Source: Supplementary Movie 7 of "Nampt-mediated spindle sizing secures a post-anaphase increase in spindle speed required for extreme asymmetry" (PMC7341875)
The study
The authors deplete Nampt, an enzyme of the NAD salvage pathway, in mouse oocytes by injecting a morpholino, and test what it does in the first meiotic division, which normally yields a large oocyte and a small polar body. They film live oocytes and measure the spindle, its movement and the cell surface.

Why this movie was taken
It is the Nampt-depleted example, to be compared with a mock-depleted oocyte in another movie. The oocyte comes from a B6CBAF1 female mouse. SiR-tubulin (green) labels the spindle and H2B-RFP (red) labels chromosomes; where they overlap the colour may look yellow or orange. Single panel: the fluorescence is a maximum projection of a confocal stack (about 50 µm deep, 3.5 µm steps) merged with one brightfield plane (grey). Frames are 5 min apart; the printed clock is hours:minutes relative to anaphase-onset, from -00:05 to 00:50. No scale bar is visible in the frames shown.

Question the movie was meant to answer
In a Nampt-depleted oocyte, how do the spindle, the chromosomes and the cell surface change through anaphase and division, and where along the spindle does the membrane move in?

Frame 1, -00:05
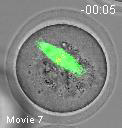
This mouse oocyte, enclosed in its zona pellucida, is about to separate its homologous chromosomes in meiosis I. Its spindle is built without centrioles. In normal oocytes, actin-based forces carry the spindle toward the cortex, and chromosome-derived Ran-GTP signals help specialise the overlying cortex. A second actin-driven move after anaphase onset pushes the outer half of the spindle into a membrane protrusion, and the furrow closes at its base, midway along the spindle [PMC6168559]. The asymmetry therefore depends on where the midzone lies when the RhoA-driven actomyosin ring cuts, and the late move can make up for a failed early one [PMC6168559]. Nampt makes NMN, the precursor of NAD, so its depletion could affect energy supply or NAD-dependent enzymes, and the movie tests whether this asymmetry holds.

Now, just before anaphase, the oocyte has a bipolar, barrel-to-spindle-shaped array of SiR-tubulin. H2B-RFP lies near its middle, consistent with homologues still held at the equator, though the strong tubulin signal hides most of them. The spindle spans about 60–65% of the cell's diameter in projection and lies slightly oblique to the cortex. Its outer pole nears the cortex, but its middle is only about a tenth of a diameter off-centre, so migration looks incomplete or the spindle unusually long. The surface is still smooth and round, with no bulge or furrow.

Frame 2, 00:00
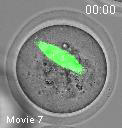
The oocyte has now reached anaphase I by the authors' clock. In mouse oocytes, the APC/C has by this point targeted securin and cyclin B1 for destruction, freeing separase to cut Rec8 cohesin along the chromosome arms so that homologues can part. The chromosomes give no usable support here: the compact H2B-RFP overlap at the spindle equator has dropped out almost completely, without matching patches appearing to either side. Homologues leaving a plate should spread their signal rather than lose it, so this is more likely a weak H2B signal lost in the merged, compressed image than a view of separation.

The spindle keeps nearly the same length, tilt and position, with its outer pole still short of the cortex, so neither anaphase elongation nor a late move outward is evident yet. The cortex also remains round, as expected if cyclin B1–Cdk1 activity is only now falling and RhoA has not yet built a contractile furrow. The oocyte therefore enters anaphase with its spindle midzone still deep inside.

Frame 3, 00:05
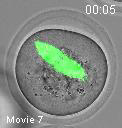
The oocyte is now in anaphase, and its spindle is pushing the two chromosome sets apart. The SiR-tubulin array has lengthened by roughly a tenth and its ends have broadened. Faint overlap patches now lie near the outer pole, with a less certain hint toward the inner end, which fits homologues leaving the equator. Sliding of antiparallel midzone microtubules by kinesins probably drives this lengthening. Most of the gain is at the inner pole, which reaches deeper, while the outer pole stays about as far from the cortex, so elongation has not carried the midzone to the surface.

The cortex has also begun to respond: the side facing the long flank of the spindle has flattened, widening the gap beneath the zona. Falling Cdk1 activity probably lets RhoA activate myosin II there, although general cortical tension could contribute. No indentation has formed, but the flattening lies alongside the central spindle rather than tightly around the outer pole, an early hint of a deep cut.

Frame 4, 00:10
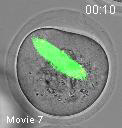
The oocyte is in mid-anaphase and starting to furrow. Its spindle has lengthened by roughly another 10%, this time mainly at the outer pole, which has advanced and narrowed its gap to the cortex, while the inner pole has barely moved. Midzone sliding could still be the cause, perhaps with an outward pull or cytoplasmic flow. A clearer patch of SiR-tubulin and H2B-RFP overlap near the inner pole supports arrival of one chromosome set there; the outer set is only faintly suggested.

The flattened flank has become a shallow concavity, and the cortex around the outer pole now forms a broad shoulder. RhoA-driven actomyosin, probably directed by central-spindle centralspindlin and Ect2, would pull the membrane in this way. The dip lies beside the outer half of the spindle, between pole and midzone, on the flank the oblique spindle runs closest to; the opposite side has only straightened slightly. In other mouse oocytes, tilted, off-centre spindles likewise furrow early and only at the nearby cortex, as if the midzone's signal weakened with distance [PMC6168559]. Ingression is therefore beginning one-sidedly, far enough from the outer pole to enclose a large volume if it continues there.

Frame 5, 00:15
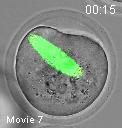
The oocyte is now furrowing more clearly while its spindle shifts outward as a unit. Both poles have moved toward the outer cortex, even allowing for slight movement of the whole cell, and spindle length has hardly changed. Midzone sliding has therefore slowed, and this step looks like transport, perhaps by actin-driven flow or cortical contraction. The outer pole now almost touches the membrane in projection, but the inner pole and midzone remain deep. SiR-tubulin and H2B-RFP overlap persists at the inner pole and is faintly visible at the outer one, which supports two separated chromosome sets.

The concavity has deepened, with a sharper bend beside the rounded outer shoulder. Actomyosin is probably pulling this flank inward, while cytoplasmic pressure may swell the shoulder. The dip faces the spindle from about a third of its length to near the midzone, and the opposite cortex shows no comparable indentation. Ingression thus remains one-sided and well behind the outer pole, so late spindle movement has not restored a tight polar-body bulge.

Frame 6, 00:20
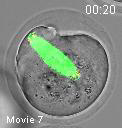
The oocyte has moved from a shallow dip to a true cleavage furrow. The flank concavity has sharpened into a notch overhung by the swollen outer lobe, as expected if actomyosin has narrowed into a contractile band while pressure pushes cytoplasm into the lobe; the rough bright edge there could be a bleb or folded membrane. The opposite cortex now shows a small kink and a flattened stretch, and a faint curved boundary has begun to appear just inside it, so ingression is probably becoming a ring, though still lopsided.

The SiR-tubulin spindle has stopped lengthening and has tilted slightly, with its inner pole drawn back a little and its outer pole still against the cortex. H2B-RFP overlap is now distinct at both poles, the clearest evidence yet that the homologue sets have fully separated.

The notch faces the spindle about a third of the way from its outer pole, on the outer side of the midzone. Even so, the cut is deep enough to enclose a lobe that is large for a polar body.

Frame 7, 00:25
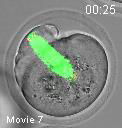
The oocyte's furrow is now closing in on the spindle itself. The notch has deepened, and a dark line, probably the ingressing membrane, runs from its tip almost to the spindle flank, about a third of the way from the outer pole. On the opposite side, the kink persists and the faint curved boundary inside the cell outline has darkened and lengthened, edging a pale bulge. It is probably the furrow seen obliquely, though a bleb overlapping the cell body could look similar. If it is the furrow, actomyosin is now constricting from both sides, still unevenly, and the volume being cut off is large for a polar body.

The SiR-tubulin array is slimmer at mid-length, and its inner pole has swung away from the notched flank and drawn back slightly. The advancing furrow may be pushing and beginning to compact the midzone. H2B-RFP stays at both poles, so the chromosome sets remain apart on either side of the cut. The rough lobe edge has rounded into a smooth bleb-like swelling, consistent with cytoplasmic pressure.

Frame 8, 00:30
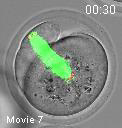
The oocyte's furrow has now reached the spindle flank and seems to be engaging it. The membrane tip presses against the SiR-tubulin array, whose edge bends there, and the inner pole has swung further from the notched side as the spindle shortens slightly. A contractile ring pushing on and starting to bundle midzone microtubules could do this, though the array is still thick, so closure is far from complete.

Across the spindle, the small outline kink has smoothed away, while the curved internal boundary persists, spans more of the flank, and points to about the same level, a third to two-fifths of the way from the outer pole. That favours one tilted ring, with the lobe wrapping over the oocyte's side, over an unrelated bleb. The cut therefore remains on the outer side of the midzone, yet encloses an unusually large lobe.

The bleb-like swelling has broadened into the expanding lobe, while the oocyte side has rounded into a smooth dome, consistent with cortical tension and pressure redistributing cytoplasm. H2B-RFP now protrudes more clearly beyond the inner spindle end and remains at the outer one, so each prospective cell keeps a chromosome set.

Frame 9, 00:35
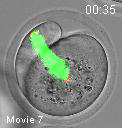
The oocyte's furrow is now squeezing and bending the spindle. The membrane tip has pressed further against the flank, where the SiR-tubulin array has narrowed and kinked; its inner half has swung round this contact. Actomyosin constriction is probably gathering the midzone microtubules. The paler edge of the array opposite the notch lies over a bright patch of lobe cytoplasm in the brightfield plane, so it need not mean that microtubules are splaying or being lost. A wide bundle remains, so the two cells are not yet sealed.

The outer lobe has inflated into a smooth dome overhanging the notch, probably from cytoplasm driven in under pressure. Across the spindle, the curved internal boundary persists beneath a smooth outer outline, as expected if the oocyte's own surface has ingressed there while the lobe wraps along its side.

The cut meets the spindle a little over a third of the way from its outer pole. H2B-RFP remains at both ends, so the oversized lobe is keeping its chromosome set.

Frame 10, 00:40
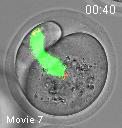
The oocyte's furrow is now folding the spindle around itself. Its tip has advanced into the flank, and the SiR-tubulin array bends into an elbow with a modest waist there, no narrower than five minutes ago. The inner end has drawn back again, but length along the curve is nearly unchanged, so bending rather than microtubule loss explains most of this. The bundle is still thick, so closure remains incomplete.

Across the spindle, the curved boundary has sharpened and meets the array opposite the waist, strengthening the case for one tilted ring; it has moved inward only marginally. The contact now lies a little short of midway, about 45% of the way from the outer pole, closer to the midzone than at the earlier position just over a third along.

H2B-RFP caps the outer end more clearly and edges the inner one, so each chromosome set stays on its own side while the oversized lobe keeps its volume. An isolated speck at the furrow tip is too small to call a lagging chromosome.

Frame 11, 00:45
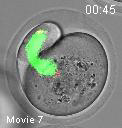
The oocyte's notched flank is still driving its furrow inward, and the spindle is yielding by folding. The membrane tip has advanced clearly, the SiR-tubulin array has bent from an elbow into a hook around it, and its ends lie roughly 15% closer together. Length along the curve falls by only about 5% and the waist slims by about a tenth, so constriction is displacing the bundle more than pinching it. Crosslinked midzone microtubules may resist compression, and lopsided actomyosin would push them sideways.

Across the spindle, the curved boundary holds its place to within measurement error and now abuts the bend, because the spindle has been pushed toward it. The pale strip outside it has narrowed because the lobe's outer edge has drawn in, so the flap of lobe over the oocyte's side is starting to retract.

Contact is now at or just past the spindle's midpoint, consistent with a midzone cut. H2B-RFP remains at both ends, standing clearer of the tubulin at the inner one, so the oversized lobe keeps one chromosome set. Closure is still incomplete.

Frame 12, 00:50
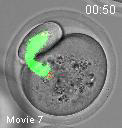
The oocyte is now constricting from both sides. The far side of the ring, until now seen mainly as an internal boundary, has become an open notch in the cell outline, edged by a small bright bleb or membrane fold. The lobe flap that lay over the oocyte's side has drawn back, probably as actomyosin gathered its base, which strongly supports one tilted furrow.

The deep furrow tip has also advanced, and the SiR-tubulin waist between the two notches is at most slightly narrower. Its inner half looks clearly slimmer, which could be midzone microtubules bundling or some of them being lost as the spindle stays hooked. A thick bundle still crosses the neck, so abscission has not occurred.

H2B-RFP marks both spindle ends; a separate speck beyond the inner one may be residual image signal and is not secure evidence of a stray chromosome. The membrane has converged near mid-spindle, about three-fifths of the way from the outer pole, leaving a lobe about 60% of the oocyte's starting diameter long and a little over a quarter wide: still unequal, but large for a polar body. Only comparison with mock-depleted oocytes can link this to Nampt.

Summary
In meiosis I, a mouse oocyte normally brings its spindle close to the cortex, moves it outward again after anaphase onset, and closes an actomyosin ring at the base of the resulting protrusion to make a small polar body [PMC6168559]. This Nampt-depleted oocyte entered anaphase (00:00) with a long, slightly oblique spindle, about 60–65% of the cell's diameter, and its midzone deep inside. By 00:10 the spindle had lengthened by roughly 20–25% and the nearer flank of the cortex was indenting. By 00:15 the spindle had shifted outward by about 4% of a diameter and its outer pole nearly touched the cortex, but elongation had cancelled this for the inner pole, which lay about as deep as at onset. H2B-RFP was distinct at both poles from 00:20, while the flank indentation became a notch and a second boundary appeared on the opposite side. Between 00:25 and 00:35 the furrow reached and kinked the spindle as the outer lobe swelled. The SiR-tubulin array then folded into a hook, and by 00:50 notches were open on both sides. A thick microtubule bundle still crossed the neck, so the movie ends before abscission. The forming polar body was smaller than the oocyte but large, with a long axis about 60% of the oocyte's starting diameter.

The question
The movie largely shows the sequence, but not its cause. The spindle elongates (00:05–00:10), moves outward late and only a little (00:15), then bends (00:35–00:50). Each pole keeps an H2B-RFP mass (00:20 onward); earlier separation cannot be followed, because the weak H2B signal almost vanishes at 00:00. The membrane moves in mainly from one flank (00:10–00:20), meets the spindle about a third of the way from its outer pole (00:25–00:35), and lies at or just past its midpoint by 00:45–00:50. Ingression therefore reaches the midzone with much of the spindle inside a large lobe. In the paper's mock-depleted movie, the spindle is about 40% of the cell's diameter, the cortex already protrudes over the outer pole at 00:05, and by 00:15 the membrane crosses near the middle of a straight spindle at the base of a polar body about 0.4 of a diameter wide. So in both cells the cut ends near mid-spindle; what differs is how deep that midzone lies. Position along the spindle is approximate because a projected spindle is merged with one brightfield plane, and one oocyte of each kind cannot show that Nampt loss caused the difference.

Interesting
First, the furrow is lopsided and the spindle folds around it instead of being pinched straight, while the contact shifts from one-third to just past halfway along. In other mouse oocytes, oblique, off-centre spindles furrow early and only at the nearby cortex, and long anaphase spindles are expected to favour large polar bodies by placing the midzone deep [PMC6168559]; this oocyte fits both. Crosslinked microtubules may resist compression, or the midzone may be drawn toward the ring. The folding is clear; the mechanism is a guess. Imaging myosin II and a midzone marker such as PRC1 in 3D, in mock and depleted oocytes, would test this.

Second, the lobe swells with a bleb-like edge (00:20–00:35), then the flap over the oocyte's side draws back (from 00:45, complete by 00:50). This could reflect pressure acting on weak cortex, followed by actomyosin recovery. Confidence is moderate for the shape change, low for the cause. Membrane and F-actin probes with local tension measurements would help.

Third, coarse granules stay in the oocyte while the large lobe looks clear. Organelle segregation may survive even when size asymmetry is reduced, or the granules may simply have lain around the inner half of the spindle from the start. Confidence is low to moderate with one brightfield plane; 3D imaging of mitochondria and vesicles could test it.

